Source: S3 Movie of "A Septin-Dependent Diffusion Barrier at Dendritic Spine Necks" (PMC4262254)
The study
The authors use cultured hippocampal neurons from embryonic (E18) rats to ask whether Septin7 (Sept7), a cytoskeletal GTPase, at the neck of dendritic spines affects the movement of membrane and soluble molecules between dendrite and spine. They use photobleaching and single particle tracking.

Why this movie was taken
It is an example of the photobleaching experiments on a membrane marker. The neuron expresses CD4-mRFP, a single-pass transmembrane protein tagged with a red fluorescent protein, together with Sept7-GFP. The chosen spine has Sept7-GFP at its neck. CD4-mRFP in that one spine is bleached with a pulse of 488 nm laser light, then imaged by spinning disk confocal microscopy at 37°C. The methods say bleaching normally follows the first 20 frames. Images are 50 ms apart, played in real time; many file frames are duplicates. The single greyscale panel is presumably CD4-mRFP; Sept7-GFP does not appear to be shown. The green strip along the bottom is not explained and may be a file artefact. No scale bar or clock is given.

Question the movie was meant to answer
How does CD4-mRFP fluorescence in the spine behave over time after the bleach pulse?

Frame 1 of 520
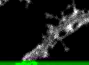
This stretch of hippocampal dendrite carries CD4-mRFP in its membranes, so the signal maps the surface on which a single-pass protein can diffuse, probably along with some marker in internal secretory or endosomal membranes. Dendritic spines branch from the shaft: a lone one on one flank has a thin, faint neck ending in a small head, while the opposite flank bears several protrusions, some stubby and some long. Brighter patches on the shaft may be folded membrane, spines seen end-on or vesicle clusters; the dark gaps are places with little labelled membrane in the focal plane.

In spines generally, membrane proteins enter and leave the head mainly by lateral diffusion through the neck, whose narrow width slows exchange. Septins could add resistance there, as a scaffold beneath the membrane. Bleaching the CD4-mRFP in one spine leaves the proteins in place but dark, so any returning signal should mainly report unbleached molecules arriving from the shaft, and its pace how freely the neck lets them pass.

The dendrite now appears to be in its pre-bleach state, with marker reaching the visible spine heads, so these necks have not excluded CD4 over the longer period of expression. One frame cannot show how fast it exchanges, and Sept7 itself is not visible.

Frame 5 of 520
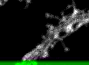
The dendrite is still at its pre-bleach steady state. Every spine keeps its CD4-mRFP, including the lone thin-necked one, and no head has suddenly gone dark. Steady brightness does not mean still molecules: single-pass proteins in other membranes typically diffuse a few tenths of a micrometre in about 0.2 s, roughly the time covered here if each frame is a new 50 ms image. CD4 is therefore probably moving in and out of the necks in equal numbers, an exchange that stays hidden while all copies are fluorescent.

The bright shaft patches and dark gaps hold their places while their fine grain changes from frame to frame, mostly from photon noise. That fits stable membrane folds, overlapping spines or stationary organelles better than quickly transported vesicles, though the interval is too short to exclude slow ones. These frames give the baseline against which loss and return in the bleached spine can be judged.

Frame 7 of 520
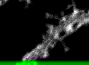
The dendrite remains at its pre-bleach steady state. The lone thin-necked spine and the long spine on the opposite flank both keep CD4-mRFP in their heads. Each head looks slightly dimmer than before, but they fade together and by no more than the frame-to-frame flicker. A bleach pulse aimed at one spine should instead darken that head abruptly and leave the other alone. Small heads hold little labelled membrane and give few photons per 50 ms exposure, so they probably fluctuate more than the shaft, and recovery in any single spine will have to be judged over many frames.

A small patch of shaft near the base of the long spine brightens in the latest frame. It could be a labelled vesicle coming into focus, but one frame cannot separate that from noise. The large bright patches and dark gaps stay put, further supporting stable structures there.

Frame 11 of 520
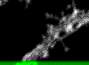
The dendrite stays at its pre-bleach steady state, and no spine has lost its CD4-mRFP. The head of the lone thin-necked spine averages as bright as before across these frames, although the latest is among its dimmest so far; swings of this size, roughly a tenth, come and go and report few photons rather than loss of marker. Its neck can be followed faintly back to the shaft. A continuous labelled neck fits an unbroken membrane path between shaft and head, though it says nothing about how easily CD4 passes along it.

The small shaft patch near the base of the long spine loses its extra brightness within a frame and remains only slightly brighter than its surroundings. It neither travels along the dendrite nor enters the spine, so there is no sign of a moving vesicle; noise over a slightly membrane-rich spot is the simpler reading. The large bright patches and dark gaps again keep their places, so the shaft's underlying architecture appears stable on this sub-second scale.

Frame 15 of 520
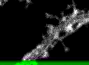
The dendrite is still at its pre-bleach steady state. Both the lone thin-necked spine and the long spine opposite keep CD4-mRFP in their heads. The changes in the outline of the heads and in the grain of the shaft reverse between neighbouring frames, so they are flicker rather than spine remodelling or cargo movement.

The thin spine's neck meets the shaft beside one of the persistent dark gaps, where a narrow labelled rim stays continuous along the dendrite's edge. This rim is probably plasma membrane seen edge-on, with the gap being interior that lacks labelled membrane, perhaps cytoplasm or an organelle such as a mitochondrion. If so, CD4 diffusing along that surface would be the nearest supply for this spine. Unchanged total brightness still cannot reveal how fast that exchange runs.

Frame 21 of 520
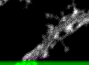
The dendrite is still at its pre-bleach steady state, and no spine has lost its CD4-mRFP. The lone thin-necked spine and the long spine opposite both keep labelled heads up to the latest frame, and their averages have not moved over the first second, so imaging alone is not yet costing them measurable fluorescence. Every frame carries its own fresh noise, so each can be taken as a separate 50 ms image. The methods place the bleach after 20 acquired images, so the baseline has now run its planned length with the spine intact.

The lone spine's head sometimes looks like a ring with a dimmer centre, most clearly in the latest frame. Averaged over the baseline, however, the head is filled and brightest at its centre, so the ring is noise rather than an optical section through a hollow membrane shell, which such a small head would hardly resolve. The neck also fades and reappears without lasting loss, as expected if few CD4 molecules occupy it at any moment.

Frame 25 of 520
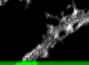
The head of the lone thin-necked spine has now lost all detectable CD4-mRFP fluorescence: the bleach pulse has destroyed its fluorophores, while the dark proteins presumably remain in the membrane. The head and neck flare for two frames, then the head is black in the next. The flare cannot be CD4 rushing in. It is most likely emission driven by the intense 488 nm light, perhaps including Sept7-GFP bleed-through. The shaft beside the neck brightens up to about fourfold and distant dendrite far less, as light spreading from the target would do. The spine vanishing within a frame of the flare fits bleaching far better than retraction.

The shaft returns to its earlier brightness, even at the neck base, and the long spine opposite keeps its head, so the fluorescent pool that could resupply this spine is essentially intact. The neck stretch nearest the shaft keeps well over half of its former signal, while the far stretch beside the head is nearly dark. The bleach therefore probably reached the head and outer neck more completely than the inner neck, although CD4 could also have refilled the inner neck within a frame. No recovery is visible in the head yet. Recovery will require fluorescent CD4 to cross the neck and exchange with the bleached copies.

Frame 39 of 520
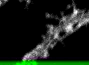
The bleached spine has not yet regained detectable CD4-mRFP: its head stays dark, so few fluorescent copies can have crossed the neck. The stub at the neck base flickers from frame to frame, but its average stays at roughly two thirds of its pre-bleach level, neither growing nor fading. It is therefore a lasting labelled inner neck, left unbleached or refilled almost at once, rather than a front of CD4 working its way outward. The outer neck shows only occasional faint specks, which a few molecules wandering out from the inner neck could produce.

Supply does not look limiting, because the shaft rim beside the base remains labelled. The long spine opposite also keeps its head, so imaging itself has not erased the marker from small compartments. The background is clipped to black, so a small amount of CD4 in the head could go unseen.

This interval covers about 0.7 s. For a typical spine, a narrow neck alone can stretch membrane exchange to seconds, so the delay cannot yet be credited to Sept7. Retraction remains unlikely, though signal returning at the same site would be the real test.

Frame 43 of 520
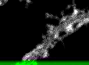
The bleached spine's head remains almost completely dark, but a faint fleck appears at its old site at the start of this interval, weakens in the next frame and is then gone. It is the first signal seen there since the pulse, and it may mark the first few fluorescent CD4 molecules reaching the head, though a fleck this weak could be chance.

The neck seems to gain a thin, nearly continuous line in the latest frame, but its average signal is the same as in the preceding interval. The inner neck has stayed labelled since the pulse, and the outer part flickers around the display's black level, so this line is no sign of the neck filling up. The head site, lying where it did before, again argues against retraction: neck and head membrane are probably still in place.

The shaft and the long spine opposite keep their label, so fluorescent CD4 remains available. Only about 0.2 s has passed here, too little to measure how strongly the neck, or Sept7 within it, slows entry to the head.

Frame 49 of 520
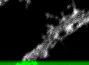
The bleached spine now shows a speck at the centre of its head that recurs from frame to frame, though at only a few per cent of the former brightness. Fluorescent CD4 is therefore probably beginning to reach the head, in numbers so small that each frame barely detects them. Because the background is clipped to black, some may have arrived earlier without being seen.

The nearly continuous line along the neck breaks up again, but the neck's average does not change: the inner part remains labelled and the outer part flickers. Single CD4 molecules entering a neck by diffusion can wander back to the shaft as easily as go on to the head, so early entry should be irregular even without a barrier. The neck's narrowness, Sept7 or both could be limiting net entry, and 0.3 s of new observation cannot separate them. The shaft and the long spine opposite remain labelled, so fluorescent supply is still available.

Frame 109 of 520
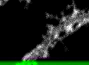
The bleached spine is regaining CD4-mRFP. Its head builds up gradually from the first specks to nearly a fifth of its pre-bleach brightness by 4.3 s after the pulse, and it is now repeatedly visible. The outer neck, which the pulse had darkened, regains signal over the same period, while the inner neck stays much as it was. The signal's return at the original site all but rules out retraction.

Fluorescent CD4 has probably diffused from the shaft through the neck while bleached copies move out. The rise is smooth rather than stepwise, and no bright packet is seen travelling up the neck, which argues against one large vesicle delivering it. Some mRFP recovering from a reversible dark state could contribute: other fluorescent proteins such as GFP do switch back within seconds [PMC4169462].

The neck therefore slows exchange without sealing the head off. In other work, membrane probes recover more slowly in mushroom spines than in stubby ones [PMC4255500], so shape alone can delay exchange. The pace seen here still combines neck geometry with any Sept7 effect, and one spine cannot separate them. The shaft and the long spine opposite remain labelled.

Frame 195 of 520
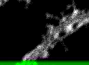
The bleached spine gains CD4-mRFP strongly through this interval. Its head roughly doubles, from nearly a fifth to well over a third of its pre-bleach brightness within 4.3 s, and is now a distinct small patch in every recent frame. Fluorescent copies are accumulating there as exchange with the shaft replaces bleached proteins.

The outer neck recovers at much the same fractional pace as the head. It looks dimmer only because a narrow tube holds less membrane, as it did before the bleach. Head and outer neck filling together suggests that much of the resistance lies between them and the shaft, probably spread along the neck or toward its base, but the signals are too weak to place it.

The rise has not levelled off, so an immobile CD4 fraction cannot yet be judged. Its persistence argues against random flicker, though not against slow mRFP dark-state recovery. The shaft's bright patches and gaps remain in place, so the surrounding dendrite has not visibly reorganised.

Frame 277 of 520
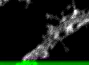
The bleached spine keeps gaining CD4-mRFP. Its head climbs from well over a third to just above half of its pre-bleach brightness, passing the halfway mark about 11 s after the pulse, and its neck is more often a continuous faint line back to the shaft. The head's hollow look comes and goes, as it did before the bleach, and reports noise.

The gain over these 4.1 s is slightly smaller than in the interval before. That is what diffusive exchange predicts: as the head fills, more of the fluorescent CD4 that enters is matched by fluorescent CD4 that leaves, so net entry slows while traffic through the neck continues. Exchange is still well short of balance, and no plateau has appeared that would reveal a trapped bleached fraction.

The shaft beside the neck has kept its label, and the long spine opposite has lost only a few per cent, so neither a depleted supply nor bleaching from imaging explains the slower gain.

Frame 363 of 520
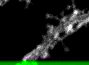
The bleached spine goes on regaining CD4-mRFP, more slowly. Its head appears as a small rounded patch in every recent frame and rises from about half to just over three fifths of its pre-bleach brightness in 4.3 s. The change is smaller than the flicker between single frames, so it shows only when many are averaged. Fluorescent CD4 still enters faster than it leaves, so exchange through the neck has not balanced. The neck varies from a continuous faint line to a broken one, with its average edging up too.

The slowing needs no second mechanism: a single approach toward balance describes the rise so far. Bleached copies held immobile in the head remain possible, but they would show as an early halt, and none is seen yet.

The shaft's bright patches and dark gaps have kept their places since before the bleach. Vesicles on motors commonly move about a micrometre per second in dendrites, so these patches are more likely fixed membrane folds, overlapping spines or parked organelles than cargo in transit.

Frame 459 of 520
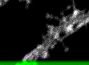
The bleached spine still gains CD4-mRFP over these 4.8 s, reaching roughly 70% of its pre-bleach brightness at the centre of the head and nearly 80% over the whole head. In the latest frame the head looks compact, filled and brighter than its neighbours, but only in that one, so this is no evidence of a sudden influx. The neck still alternates between a faint line and fragments, at about three quarters of its earlier average.

The head's centre now looks about as bright as the head of the unbleached long spine opposite. Before the bleach it was about a quarter brighter, so this match does not yet mean complete exchange. Most of the head's CD4 has nevertheless been replaced, probably by diffusion through the neck, so most of it must be mobile; a smaller trapped fraction remains possible. If Sept7 hinders CD4 here, it probably slows passage rather than blocking it, but without a septin-free neck for comparison its contribution stays unresolved.

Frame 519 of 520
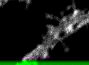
The bleached spine ends the movie holding its regained CD4-mRFP, with no measurable further gain over the last 3 s. Averaged over these frames, its head stands at about 70% of its pre-bleach brightness at the centre and 80% over the whole head, and the neck at about three quarters. The latest frame's hollow, dimmer head is again flicker. Rates this low are hard to tell from zero in 3 s, so this could be the start of a plateau or only the slow end of the rise.

Overall, the spine went dark abruptly, showed its first specks within about a second, passed half of its former brightness about 11 s after the pulse, and kept climbing at a falling rate until about 22 s. That smooth curve is what diffusion of fluorescent CD4 through a narrow, open neck would probably produce, with entry and exit of fluorescent copies now closer to balance. The missing fifth to third may be exchange still to come, bleached CD4 held in the head, or the few per cent of label that imaging has cost the unbleached dendrite.

The stable shaft gives no sign that remodelling or cargo delivery drove the recovery. How much Sept7 slowed it would need measured curves from spines with and without Sept7 in their necks.

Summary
CD4-mRFP is a single-pass protein that can diffuse in the membrane joining dendritic shaft, spine neck and head. Before the bleach, the lone thin-necked spine carried labelled CD4 at steady state. A flare in frames 22–23 (about 1.1 s, taking each frame as a new 50 ms image, which their independent noise supports) marked the pulse, and the head was black at frame 24. The inner neck kept well over half of its signal.

The head showed its first faint specks from frame 40, then rose smoothly: nearly a fifth of its pre-bleach brightness by frame 109 (4.3 s after the pulse), well over a third by frame 195 (8.6 s), half at about 11 s, and 70–80% by frame 459 (22 s), with no measurable gain in the last 3 s. Fluorescent CD4 probably entered from the shaft by diffusion while bleached copies left. The shaft and the opposite long spine kept their form throughout and lost at most about a tenth of their signal.

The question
CD4-mRFP fluorescence in the spine falls at once to below visibility, reappears within about a second, and climbs at a slowly falling rate to about 70% (centre of the head) or 80% (whole head) of its pre-bleach level. The movie answers this clearly for the course of loss and return, and only partly for completeness, because the rise had barely levelled off at the end. The background is clipped to black, so the earliest entry is hidden and an initial lag cannot be taken as real. The neck is passable to CD4 if the return is exchange. Sept7's effect cannot be judged from this spine, because no neck without Sept7 is shown. As a rough guess, a head of 1–2 µm² behind a neck about 1 µm long and 0.1 µm wide would exchange a membrane protein with a diffusion coefficient of 0.1–0.5 µm²/s over roughly 7 to 70 s by geometry alone, so this pace does not by itself require a septin barrier.

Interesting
1. The inner neck was never fully bleached, while the outer neck and head recover at a similar fractional pace. The neck therefore does not visibly fill before the head, and the resistance may lie along the neck or near its base, where septins would sit. Confidence is moderate for the shared pace and low for the place of resistance, because the neck signal is weak. Bleaching only the head, then head and neck, in spines with and without Sept7 at the neck would test this; repeating it in fixed cells would expose mRFP dark-state recovery, a known artefact with other fluorescent proteins [PMC4169462].

2. The head's return fits one gradual approach to balance, with no need for separate fast and slow pools. Whether the missing 20–30% is unfinished exchange, CD4 trapped in the head or label lost to imaging is open. Confidence in the single course is moderate, in the final level low. Recording for a minute or more in many spines, with single-particle tracking in the head and a block of exocytosis, would separate these.

3. In the companion bleaching movie of Sept7-GFP, a bleached patch at a spine base regains only part of its signal over 12 minutes while its unbleached neighbour persists. If the same holds here, the septin at this neck would stay largely in place during the seconds CD4 needs to exchange, so CD4 must pass a standing structure rather than wait for it to disassemble. Confidence is moderate for the slow turnover, from one patch in another cell, and low for its role here. Following Sept7-GFP and CD4-mRFP together in the same neck would test it.

